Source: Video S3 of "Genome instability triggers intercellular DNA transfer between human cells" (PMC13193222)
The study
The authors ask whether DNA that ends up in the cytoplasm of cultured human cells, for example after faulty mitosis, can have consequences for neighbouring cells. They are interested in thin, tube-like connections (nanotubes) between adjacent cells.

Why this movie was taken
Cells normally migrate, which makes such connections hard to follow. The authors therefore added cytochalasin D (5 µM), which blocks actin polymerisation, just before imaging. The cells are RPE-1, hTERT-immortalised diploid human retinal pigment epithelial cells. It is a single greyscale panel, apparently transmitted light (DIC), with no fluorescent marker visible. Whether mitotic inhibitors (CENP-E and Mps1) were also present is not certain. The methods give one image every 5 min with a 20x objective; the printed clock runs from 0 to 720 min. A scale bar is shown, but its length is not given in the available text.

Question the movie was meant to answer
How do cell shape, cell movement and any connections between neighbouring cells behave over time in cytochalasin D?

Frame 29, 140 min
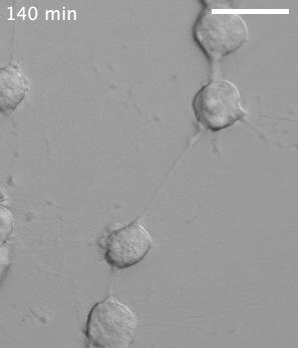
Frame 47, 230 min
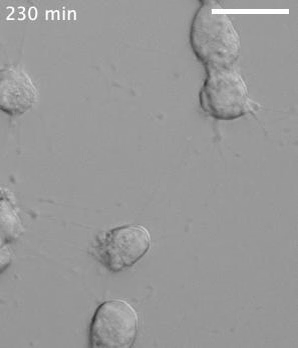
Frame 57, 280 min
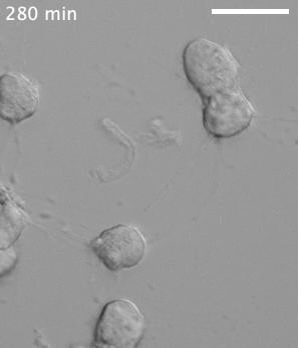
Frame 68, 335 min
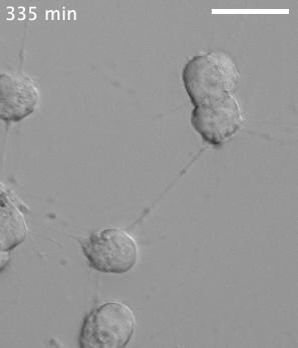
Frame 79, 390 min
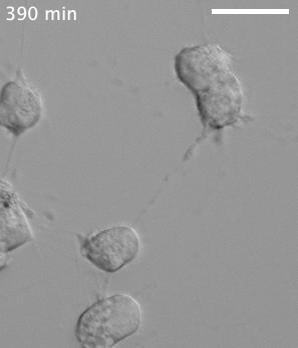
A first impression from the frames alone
Nearly invisible threads reopen into thick, filled tubes hours later. Seen: the lower neck thins to a hairline by frame 29 and is a thick neck again at frame 87. The long bridge is barely detectable at frames 33-54 and swollen and beaded by frames 66-70. A diagonal strand is visible at frames 17-18 and is hairline or unseen for most of the movie. A strand on a similar diagonal becomes an even-sided tube by frames 132-134. Inference: the hairline may be a drained but continuous membrane tube, a reversible dormant state rather than a stage of breakage. If so, counts of links by transmitted light would underestimate lasting connections, and a lost link could carry material again. Known: a membrane tether can be thinner than the optical limit. That the diagonal link is the same strand throughout is not proven.

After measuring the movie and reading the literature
One cell link fades, then visibly returns
One of three thin links between drug-rounded human cells nearly vanishes for about two hours and then reappears between the same cells and carries a lump of material, but the movie cannot show whether it is the same thread, and a slow focus drift may explain part of the change.

Cells in cytochalasin D round up and stay joined by thin strands. The first reader proposed that three strands fade to near nothing and later refill. One of the three clearly fades and returns between the same cells; whether it is the same thread is not shown, and the test I could run did not decide it.

That link is the long bridge. Its line strength falls from about -8 grey levels to the level of empty control strips at frames 30-54, then recovers to -7.5 by frame 75. Averaged frames show a faint trace in the lower third bowing aside and coming back. A strict tracker linked old to new forward in two of three stretches and backward in one, and the trace was no deeper than null tracks. Parallel strands are present, so a sister strand could have taken over. After the line darkens, a lump crosses from the lower cell to the upper pair in about 85 minutes. So the 'swelling' is mainly moving cargo, which the authors mark in Fig. S1A.

The neck gives way to shifting strands, and its thick return is a broad stalk from the lower cell. The late diagonal tube joins cells that have moved and has no traceable tie to the early strand.

The repeat evidence is weak. S2 is the parent field of this movie. One of five links picked there by eye also fades and returns. An automatic census gave two returns in 24 faded segments, like other time windows, though it missed both known cases. In supplement-10, an independent cytochalasin movie, the one link followed fades after carrying DNA and does not return by 300 min.

Optics matter. Spots on the dish fade from frame 34 and rims brighten from about frame 55, as in slow focus drift, and lines reappear together at about four sites at frames 57-69. But there is no focus step then, no field-wide dip and recovery, and some links behave differently.

I put a surviving tether at 0.45, focus at 0.25 and replacement at 0.25; a general reversible dormant state has little support. Drainage and an open lumen are untested. The paper already states that the nanotubes pre-exist and carry bulky cargo and prints this link with no clear strand at 170 min. Phase imaging elsewhere has followed nanotube thickness to rupture. What is left is one link's fade and return, needing a membrane label and z-stacks.

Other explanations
1) Focus drift or changing height of a suspended thread explains most of it (about 0.25). For: slow drift, clustered reappearances, a second link about 700 px away nearly in step, stronger bright side at frames 27-30 and dark side later. Against: the link was also mainly dark at 6-21, so it is not a simple sign flip; no focus step; no field-wide dip.
2) The old bridge was lost and a sister strand or new process took over (about 0.25). For: parallel strands and a separate process from the upper cell at about 30-56; trackers missing in the middle gate, and backward in the lower gate. Against: bowed trace by eye; no advancing tip seen, though 5 min sampling could miss it.
3) A reversible drained state as a general property of links (0.05). For: the long bridge and one link picked by eye. Against: 1 of 3 named links, 0 of 1 independent movie, census 2 of 24 with 0-2 in other windows, and about 80 'lost' against 9 'new' detections in overlapping windows.
4) Noise: rejected for the return (3 or more times control), not rejected for the faint trace.

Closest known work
Nearest: PMC13193222 (source, opened): same link and same cargo, printed with a panel in the faded phase; what is left is the explicit fade and return of 1 link. PMC13247071 (opened, passages): label-free thickness of single salmon keratocyte nanotubes (100-900 nm) followed in time, some to rupture; differs in cell, no drug, and no return in the passages read. PMC12587739 (opened, passages): cytochalasin B lowers nanotube number in U87 cells; no single-link history in the passages read. PMC11035862 (opened, passages): thick and thin tube types and cargo movement over tens of minutes. PMC7018976 and PMC6334941 (abstracts only): theory of beaded tubes and of solid cargo in a narrow tether. Seven searches of open PMC titles and abstracts found no report of a link lost from view for hours and regained.

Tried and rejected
Drift: at most 0.4 px on sampled pairs, which skip the jump at 123-124. Debris chosen in one window as a focus gauge: rejected, each set peaks in its own window; replaced in a check. Rim measure in a check returned nan. Neck and diagonal kymographs in a check are contaminated by cell edges. The S2 kymographs in a check show jumps where the search swaps lines, so pictures were used too. The census has low sensitivity: it missed the main link and the other hand-picked return. In the tracker some null tracks sit on real debris lines, so the null is strict. Lump position at frame 66 in a check is an outlier. Link brightness in supplement-10 was judged by eye, not measured.

